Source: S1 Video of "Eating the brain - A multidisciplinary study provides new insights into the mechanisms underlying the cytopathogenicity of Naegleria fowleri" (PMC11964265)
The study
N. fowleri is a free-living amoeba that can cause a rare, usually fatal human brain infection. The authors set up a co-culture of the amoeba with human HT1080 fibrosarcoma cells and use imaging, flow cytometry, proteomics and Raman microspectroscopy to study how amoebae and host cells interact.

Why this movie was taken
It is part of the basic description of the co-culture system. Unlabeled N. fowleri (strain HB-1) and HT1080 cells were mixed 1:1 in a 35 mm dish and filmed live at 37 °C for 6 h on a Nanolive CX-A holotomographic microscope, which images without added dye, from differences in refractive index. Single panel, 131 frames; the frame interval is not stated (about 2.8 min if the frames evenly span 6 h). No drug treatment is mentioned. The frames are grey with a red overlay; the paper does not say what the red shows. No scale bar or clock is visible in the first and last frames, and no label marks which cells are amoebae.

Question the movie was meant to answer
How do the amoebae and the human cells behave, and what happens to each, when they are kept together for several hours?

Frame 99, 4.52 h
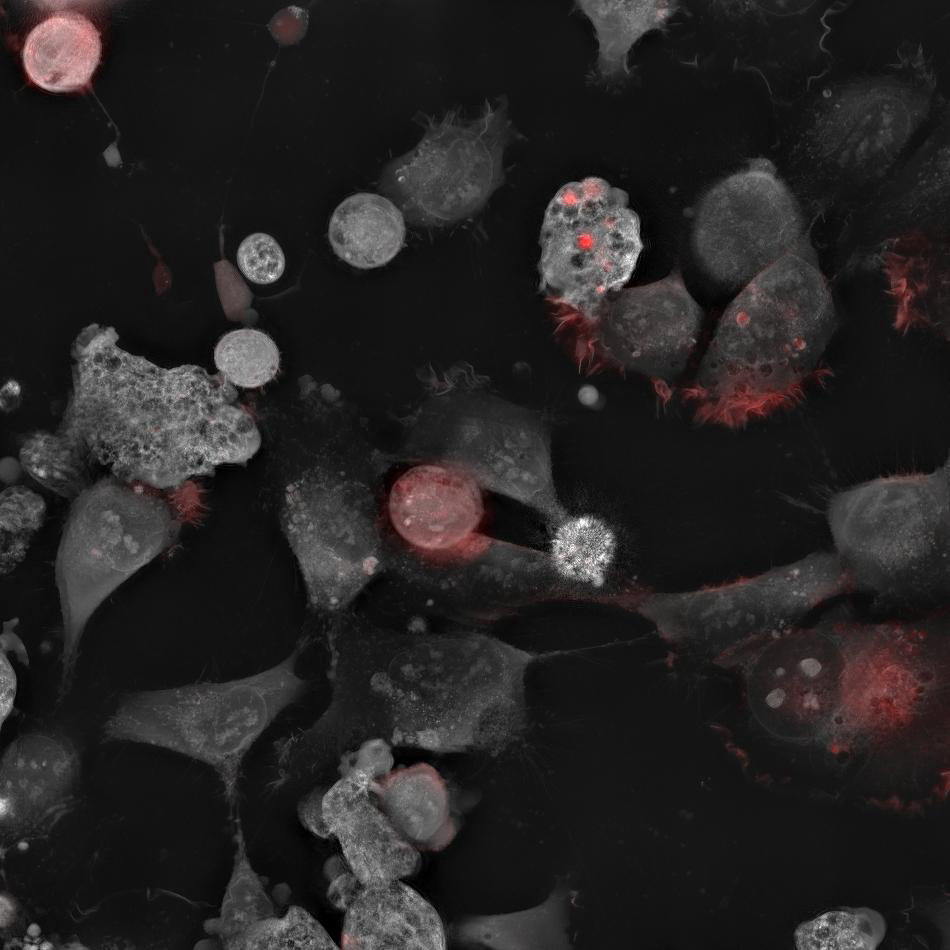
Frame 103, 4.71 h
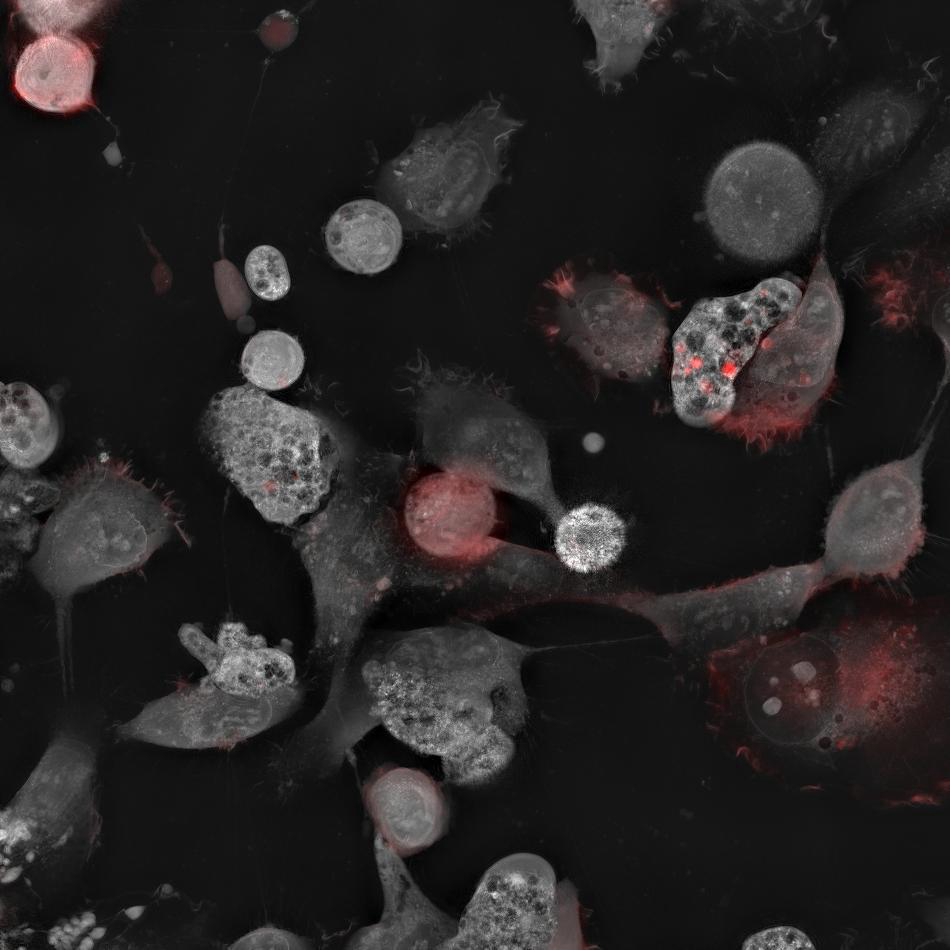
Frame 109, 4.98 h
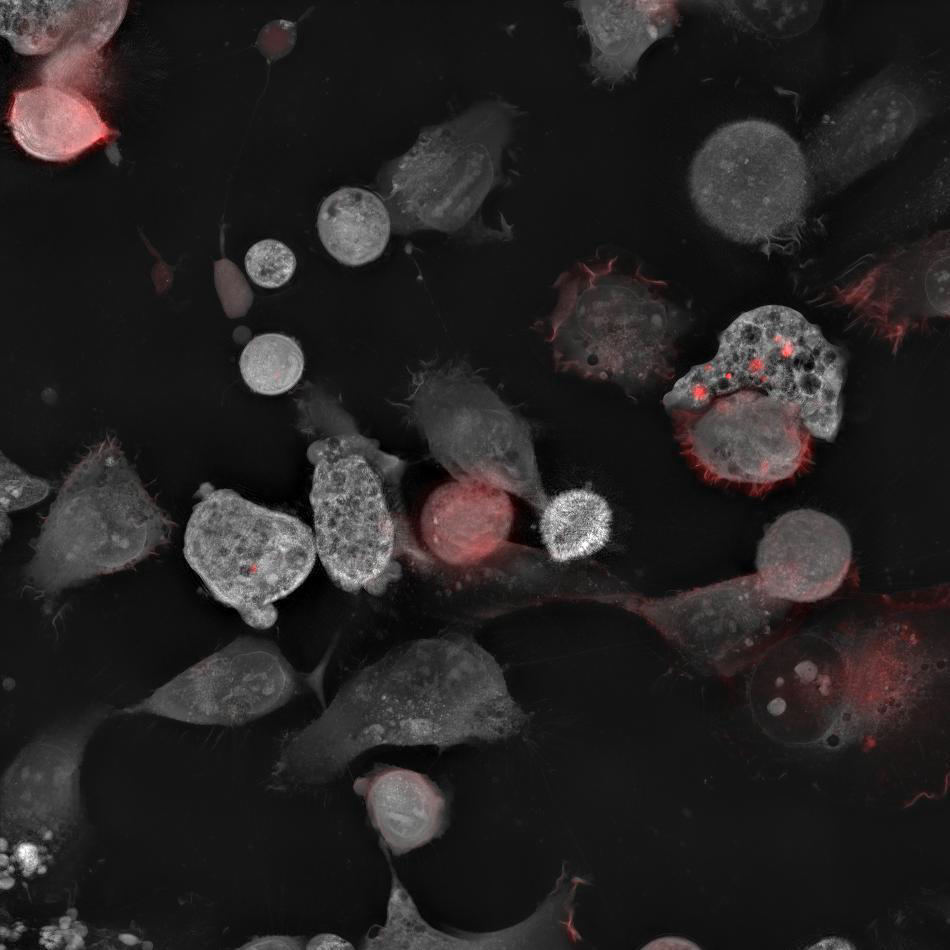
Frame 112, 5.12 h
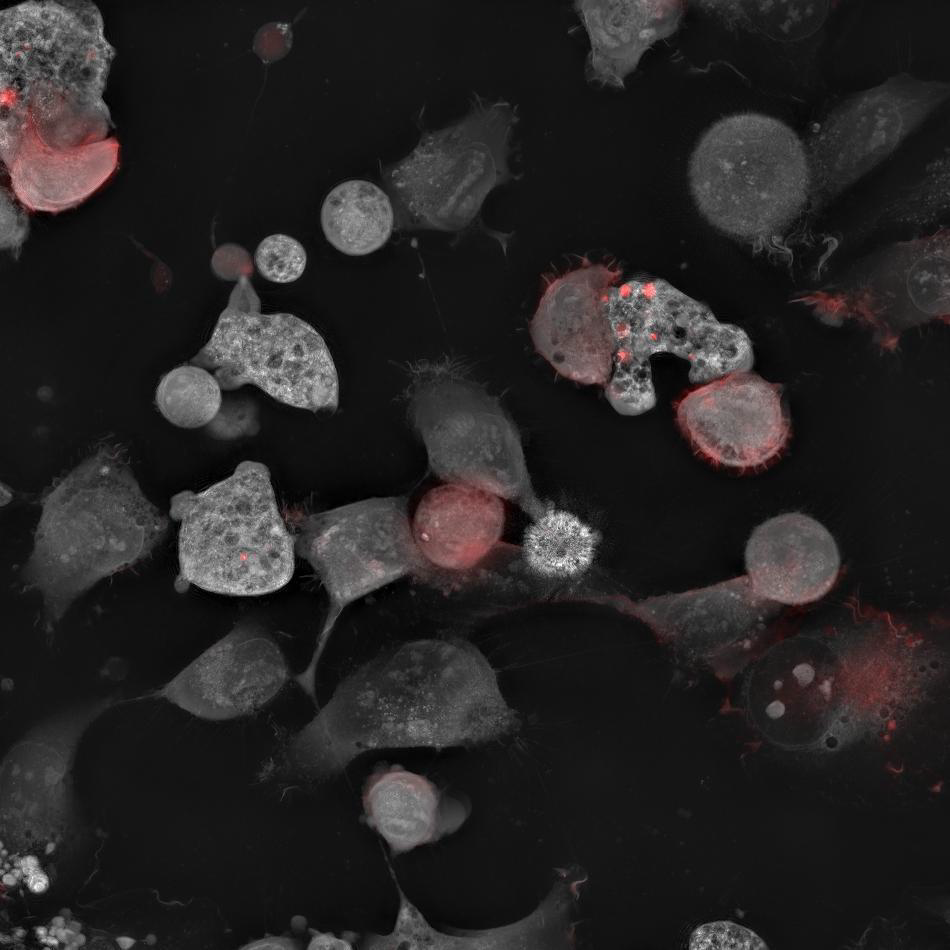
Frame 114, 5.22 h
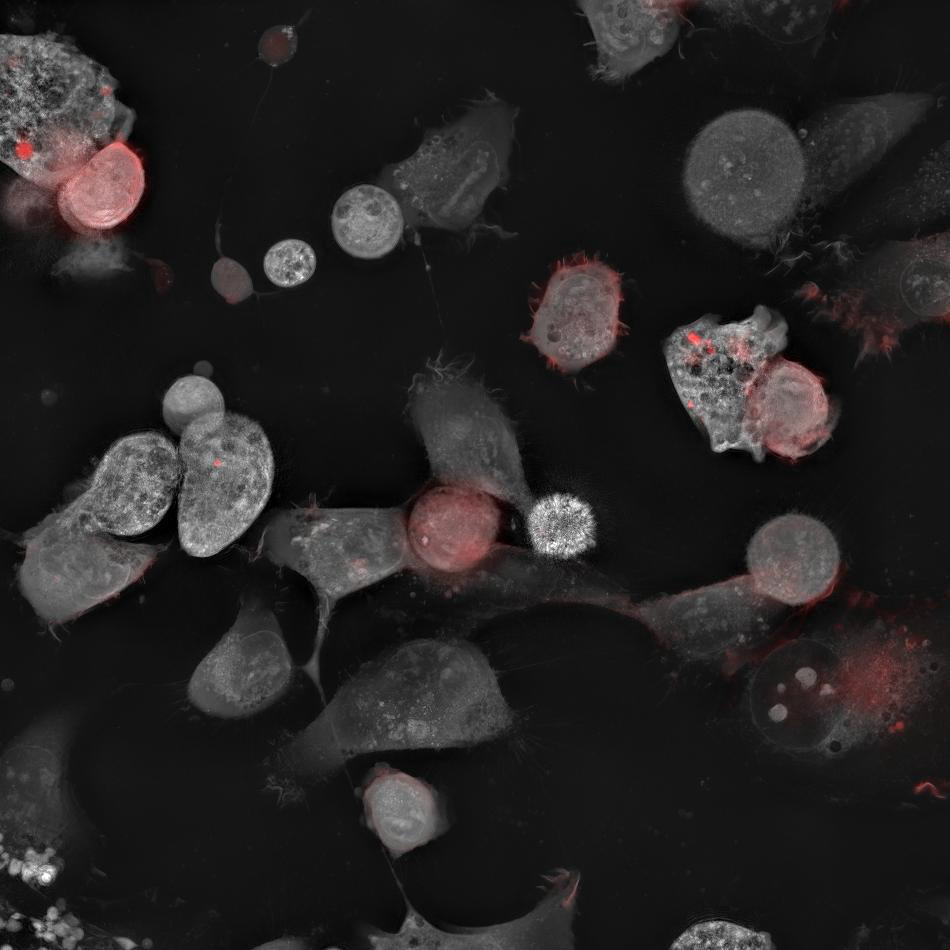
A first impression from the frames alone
A host may have died flat, as a ghost, without rounding or bursting. This cell had a filled, ruffling cytoplasm until about 3.4 h. By 5.2-6.0 h its nucleus is a sharply outlined, empty-looking disc with compact round nucleoli. Its cytoplasm is close to the dish background apart from a patch of overlay signal beside the nucleus, and its outline hardly changes from about 5.2 h. In refractive-index imaging, loss of cytoplasmic dry mass with a clear, still nucleus is what a permeabilised cell would look like. My notes looked for death as rounding or bursting and counted this cell as attached and surviving. If it leaked, the 'no lysis' conclusion is wrong and the most lethal outcome is the least conspicuous. Extreme thinning of a live cell, or a shift in the focal plane, could look similar.

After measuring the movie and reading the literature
The "ghost" host cell is alive and ruffling
One thin human cell that looked as if it had leaked and died after an amoeba pressed on it keeps ruffling its edge to the last frame and keeps its central contents, and its clear nucleus looked much the same before the amoeba arrived.

The first reader suggested that a flat HT1080 cell at the lower right, pressed by an amoeba at about 3.1-3.3 h, died without rounding or bursting and stayed as a leaky ghost. The two tests that would settle membrane integrity, an impermeant dye and calibrated dry mass, cannot be run on this file. What the pixels show argues against the idea.

The appearance is real: late on, the cell is thin, with a dark, finely rimmed nucleus, round nucleoli and red gathered beside the nucleus. Its outer lamella is barely above dish grey. But the look is not new. The same nucleus, equally clear, is visible at frame 1. Median nuclear grey was 27-35 before contact, 45 at frame 88 and 30-31 from frame 112; area stayed near 8,000 px. The 'filled' state was a temporary thickening around frames 64-80.

The cytoplasm beside the nucleus did not empty: 51-54 grey from frame 88 to 131, against 31-44 before contact. No proven lysed cell was available as a positive control, so this alone is weak.

Most decisively, the edge keeps moving. With amoebae masked, ruffle pixels are present at the lower margin in 35 of 35 frames from 97 to 131; a dish strip is clean in 33 of 35. Over frames 97-123 overlap between successive frames is 0.05, against 0.49 for a static speck, so these are not fixed debris. They lie on the faint lamella around this cell's own nucleus. Ruffling to 6 h was one of the first reader's refutation tests.

Some measurements lean the other way. Ruffle area shrinks over time, local red falls from 39 to 23, and perinuclear grey drifts down about 6%. Red falls over the whole field, so bleaching is likely, and the paper does not say what it marks. A small resealed wound, declining health or later death remain possible. The verdict covers this one cell, not host lysis in general.

The paper uses the movie to show co-culture and ingestion and describes no such cell; Figs 1 and 5 and S1, S2, S9 and S10 Figs plot no host viability over time. It does discuss contact-dependent lysis. Published label-free lytic death shows swelling, rupture and a steep mass loss; none was seen here.

A leftover lead: as the amoeba withdrew, the freed edge ruffled strongly and dark vacuoles appeared nearby, resembling macropinocytosis. One cell, a noisy count, cause untested.

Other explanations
1. Permeabilised flat ghost by 6 h (first reader): about 2%. For: dark nuclear disc, lamella near background, fading red. Against: ruffles in 35 of 35 frames, no perinuclear loss below the pre-contact level, same look before contact. The reader's own refutation test (ruffling to 6 h) is met. 
2. Focal-plane shift as the sole cause: under 5%. For: one rendered view, z unknown. Against: dish grey, nuclear rim and nucleoli stay stable and sharp; cannot make ruffles. 
3. Brief wounding then resealing, or a weakened living cell (both compatible with being alive): about 10%. For: contact, thickening, ruffles and vacuoles soon after, and slow decline in ruffle area. Against: no sudden loss of grey in the sampled frames; no dye; a newly freed edge may ruffle anyway. 
4. Red loss as leakage: about 5%. Red falls across the whole field from the first frames, which fits bleaching; what red marks is not stated. 
5. Ruffles belong to a neighbour: about 2%. They sit on the lamella around this nucleus.

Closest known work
Nearest opened: PMC6994697 (passages), label-free phase imaging of lytic death: swelling, membrane rupture and a typical steep fall in cell mass, with these cells staying adherent. Same: label-free time-lapse of dying cells. Differs: prostate cells and drugs; our cell shows no such steep drop in grey and keeps ruffling. 
PMC11964265 (source, opened in passages): same system; this cell's fate not described. 
PMC8355319 (opened in passages): colliding or rolling ruffles form macropinosomes in macrophages; resembles the ruffle-then-vacuole sequence, different cell, no amoeba. 
PMC8413278 and PMC8616307 (abstracts only): holographic classification of live, apoptotic and necroptotic cells; review of trogocytosis in single-celled eukaryotes. 
Left as new: nothing established. At most, one unreplicated sequence of contact, ruffling, vacuoles and respreading.

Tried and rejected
Frame-to-frame texture correlation by region did not discriminate: the empty-dish box gave 0.43, above the lamella's 0.17, and bright objects probably crossed it. Replaced by ruffle counts with dish and static-speck controls and an amoeba-masked count to frame 131. Raw correlation of the dish strips in a check (0.25-0.26) also exceeded the margin's 0.12, so only comparison with the static speck is informative. Vacuole count was noisy (0-2 before contact; 2-11 after, including 9 at frame 71, before vacuoles are visible by eye) and carries no claim. A check returned nothing and was rerun. No proven permeabilised cell was found as a positive control for loss of grey, so the grey-level result alone is weak; the ruffles carry the verdict. Display grey of one rendered view is not calibrated refractive index; integrated dry mass was not measured.

